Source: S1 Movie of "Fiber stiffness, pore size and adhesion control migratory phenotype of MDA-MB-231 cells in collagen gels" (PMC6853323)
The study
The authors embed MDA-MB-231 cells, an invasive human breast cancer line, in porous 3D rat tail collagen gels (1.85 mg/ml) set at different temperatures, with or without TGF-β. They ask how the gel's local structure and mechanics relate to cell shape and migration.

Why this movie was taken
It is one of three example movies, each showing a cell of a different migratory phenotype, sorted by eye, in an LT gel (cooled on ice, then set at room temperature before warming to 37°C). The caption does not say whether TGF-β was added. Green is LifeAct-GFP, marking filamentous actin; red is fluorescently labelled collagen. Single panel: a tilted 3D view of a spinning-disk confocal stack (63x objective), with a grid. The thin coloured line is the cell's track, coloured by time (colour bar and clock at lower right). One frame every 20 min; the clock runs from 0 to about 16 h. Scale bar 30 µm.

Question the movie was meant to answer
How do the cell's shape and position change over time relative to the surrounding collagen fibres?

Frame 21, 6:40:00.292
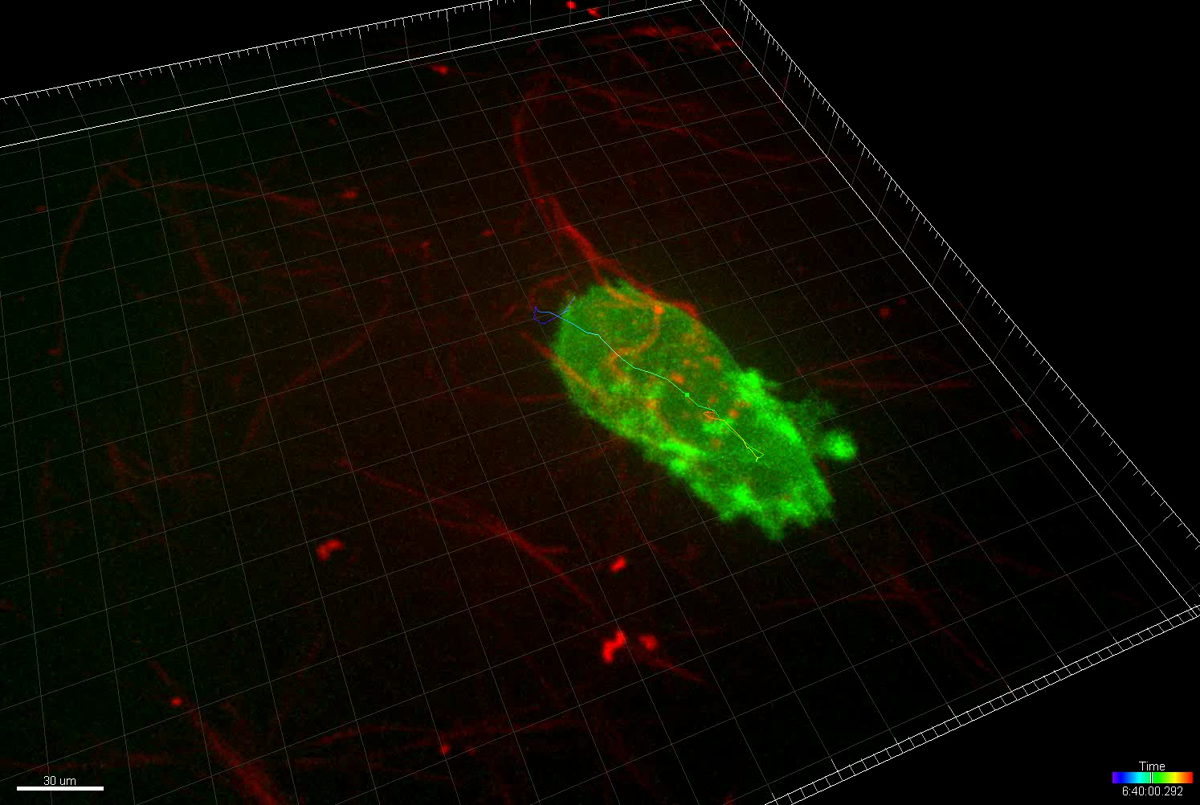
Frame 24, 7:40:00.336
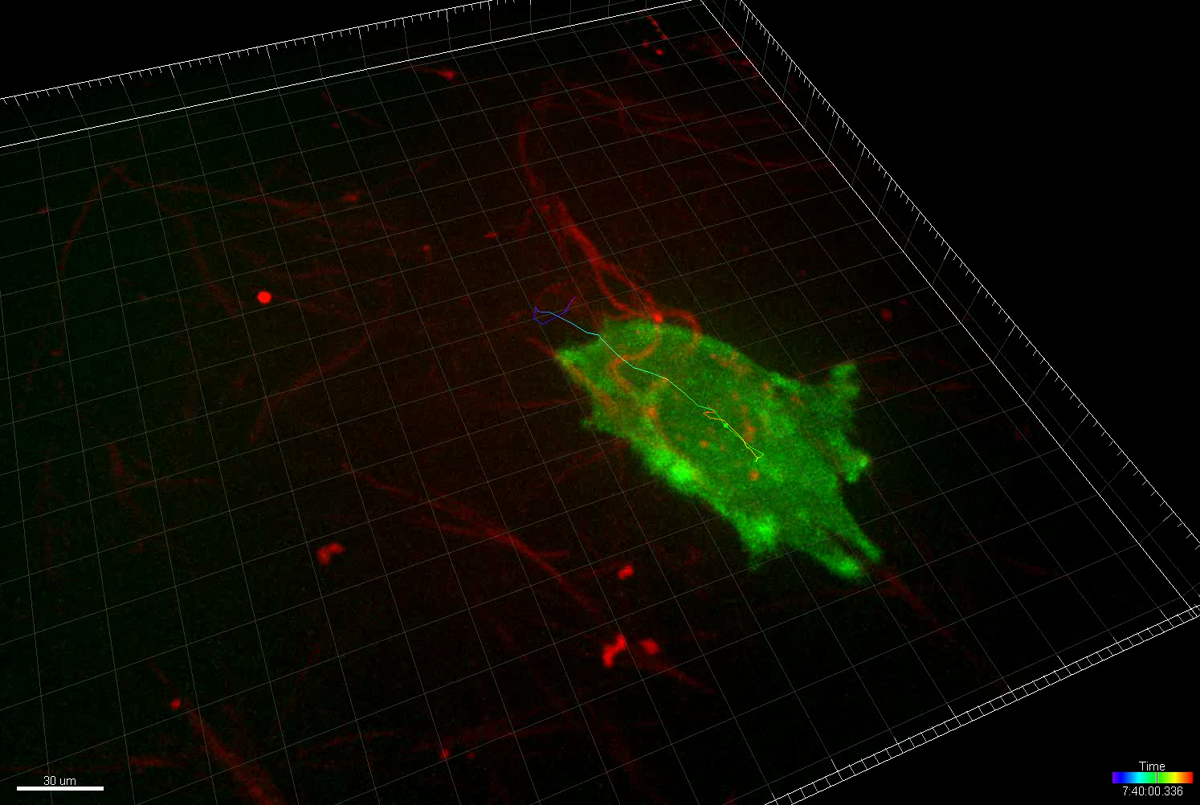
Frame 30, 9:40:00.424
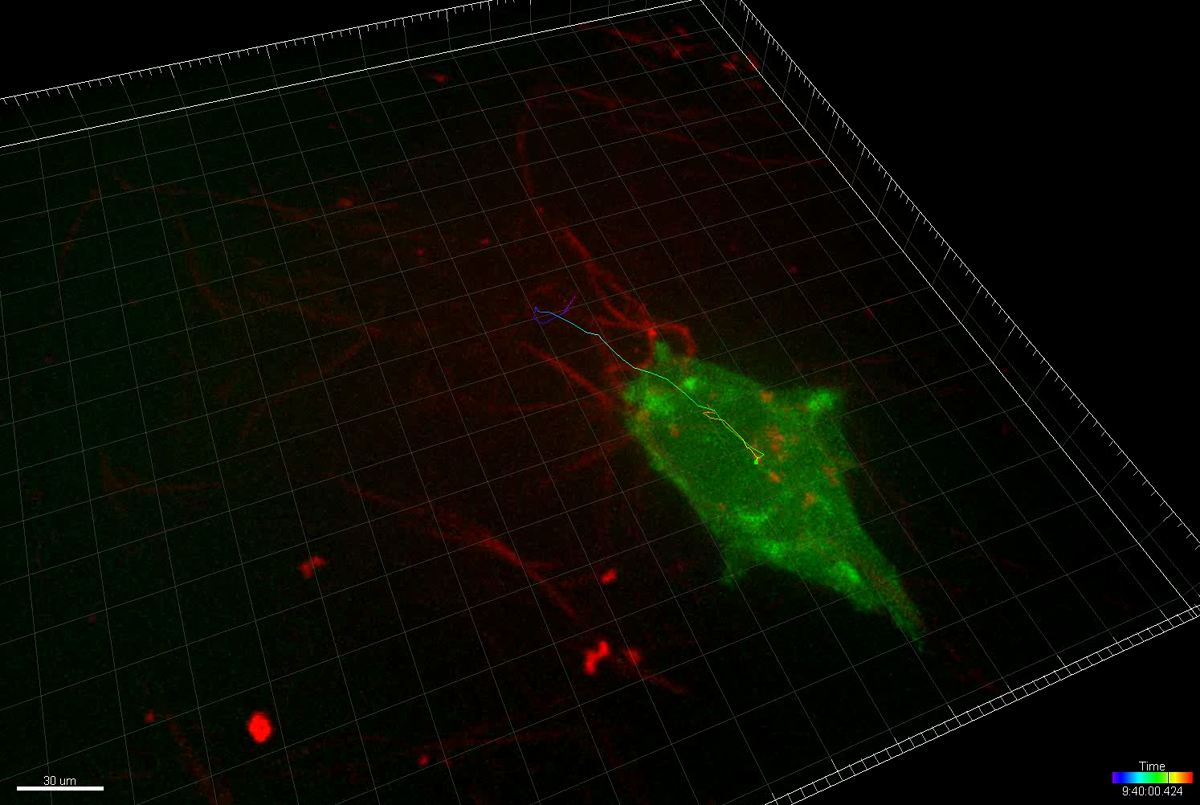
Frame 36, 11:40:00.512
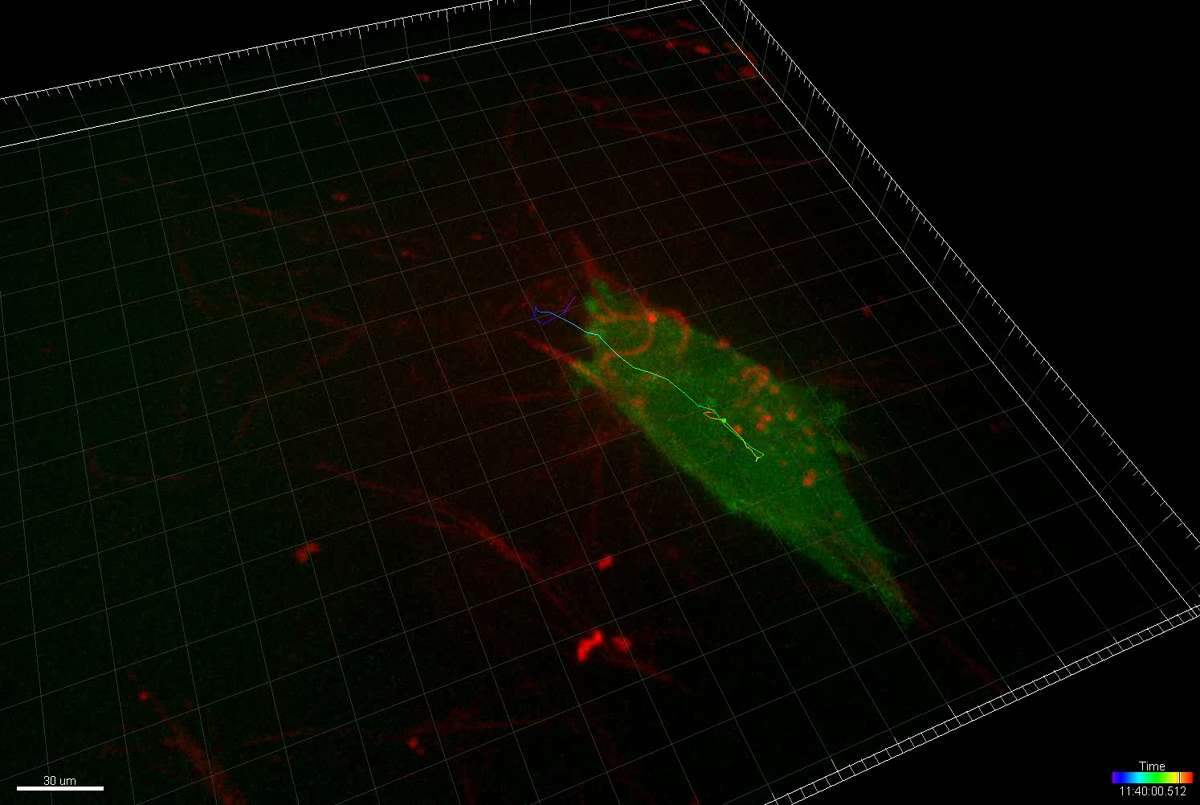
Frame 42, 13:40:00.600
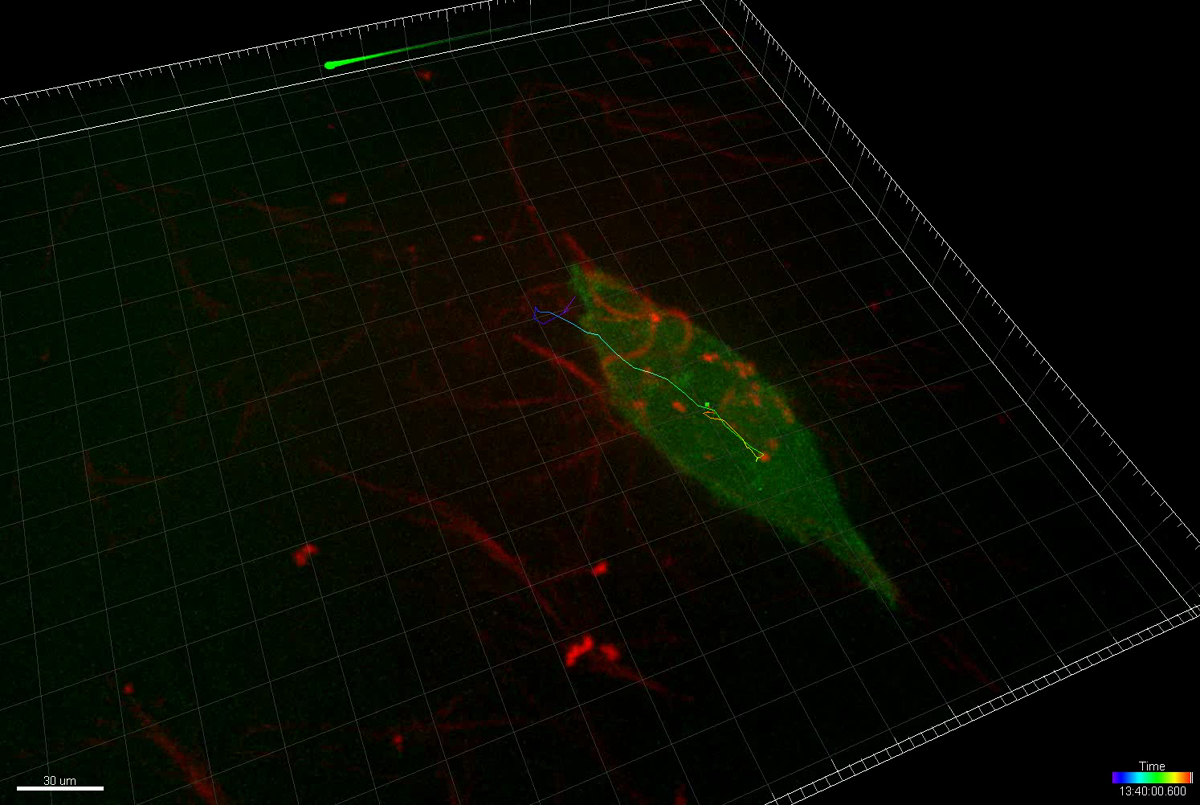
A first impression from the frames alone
The new front forms at the rear point that was pulling on collagen. Seen: a small rear point persists by the node from 8:40, and the node is drawn toward the cell while the front stalls. That point becomes a LifeAct-GFP-rich lobe by 10:20 and is the leading end by 11:40. The old front hardly retracts, so the cell reverses by promoting its tail rather than collapsing its front. Inference: a retained adhesion under load may switch from trailing anchor to protrusion site, perhaps through force-dependent adhesion signalling. This is one event, and guidance by the nearby bundles could explain it equally well.

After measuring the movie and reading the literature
Stalled cancer cell re-extends backward along collagen bundles
In one filmed breast cancer cell, after the front stalled, the rear pushed back out beside two collagen bundles into space it had just left, first next to a collagen knot, but whether pulling on collagen chose that spot is untested.

What could not be tested comes first: this movie has no force or adhesion marker, no cut bundle and only one reversal, so the cause of that reversal stays open.

This MDA-MB-231 cell crawls down a channel between two collagen bundles, stalls, and extends back the way it came. The first reader proposed that the rear point pulling on a collagen node became the new front.

Seen. From 8:40 to 10:00 a small rear point sits just below the bright node. At 10:20 an actin-positive lobe enters the collagen loop there; measured from the node, that side advances about 12 um in one frame against about 6 um for the middle of the rear, at three thresholds. The old front holds its place while the rear moves back about 25-30 um, so the cell lengthens rather than dropping its front. Frames 44-50 are held images.

Against the pulling idea. The node moved about 5 um cellward while the rear was retracting, then stayed still during the stall. It moved about 3 um more only with or after the lobe, possibly with the surrounding gel. The lead is brief: at 10:40 the middle of the rear is nearly level, and at 11:00 it is ahead while the node side has slipped back. At 11:20 a second prong ran along the lower bundle, where no point had persisted, so 1 of 2 prongs fits. Other rear places were as actin-rich earlier without leading. In S3 Movie a retained tail is not promoted; S2 cannot test it: 0 of 2 repeats.

In the idea's favour, the node does not spring back, which is compatible with retained load, and the place of the point and of the first protrusion coincide.

Explanation. Contact-guided re-extension after a stalled front fits best (inference, about 60%). Against it, it does not explain why the node side goes first. Return over ground just left fits too: the rear re-enters space vacated two to three hours before.

In print. Fig 2c of the source paper shows this very cell, in LT gel with TGF-beta, its track doubling back; the text treats S1 as amoeboid movement between parallel fibres. Stall, re-expansion and a new opposite lamellipodium in about 100 min are published for this cell line on microlanes, and return over visited ground for MDCK cells. What is left is one such reversal in 3D collagen, starting beside a deformed node: an ordinary event with an untested cause.

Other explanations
1. Tethered rear point under load becomes the protrusion site (first reader). For: the point persists for five frames where protrusion first resumes, at all thresholds; the node moved cellward about 5 um earlier and did not spring back. A node that stays displaced is compatible with retained load. Against: no further pull during the stall; the later cellward step (about 3 um, frames 31-33) comes with or after the lobe, so may be its result; 1 of 2 prongs lacked such a point; the node-side lead is lost by frame 34; no force or adhesion marker. About 17%.
2. Return along the path just left (footprint or ready-made channel). For: the rear re-occupies ground vacated in frames 24-27 and goes only to about its frame 22-23 position; known for MDCK cells on lines. Against: no footprint imaged; not separable from contact guidance. About 17%, may act with the main explanation.
3. Drift, focus or overlay artefact. Drift explains about 20 px of apparent backward motion by frame 36, not the lengthening within single frames. The track line adds false bright spots near (600,335); masked in checks. About 3%.
4. Chance choice of site in a single event. About 3% as sole account.

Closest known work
PMC7153896 (opened), the nearest: MDA-MB-231 cells, some with LifeAct-GFP, on fibronectin microlanes. Same: front stalls, rear stalls, cell re-expands and a new lamellipodium forms at the opposite edge, about 100 min. Differs: 2D lanes, the cell rounds up and leaves the end, no fibres to pull. Left as new: one such reversal in 3D collagen in which the old front stays put and the first rear protrusion appears beside a deformed collagen node.
PMC8257581 (opened): MDCK cells on lines return over visited ground because of footprints. Differs: cell type, 1D/2D, no collagen bundles.
PMC8956187 (opened for reversal and rear terms only, no match): single cells align fibres and so guide themselves.
Not opened, abstract openings only: PMC5662575 and PMC4589685 (fibres guide single protrusions); PMC6863396 (membrane tension and rear retraction).
None of six searches returned a paper whose title or abstract opening reports a loaded rear adhesion becoming the new front in 3D collagen; that is not proof of absence.

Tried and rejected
Raw node tracking seemed to show recoil on reversal; with drift removed there is none, and the node even moves about 3 um further cellward in frames 31-33. Several reference patches locked on to the rendered grid and gave zero motion, so the drift correction in a check was dropped for clumps A and B. The brightest-rim measure picked up the track line from frame 34 on; replaced by masked measures. One edge script failed. My first statement that the two clumps disagree by several px in the window was wrong: they agree within 3 px in frames 25-36. Frames 44-50 as a long pause: rejected, held images.

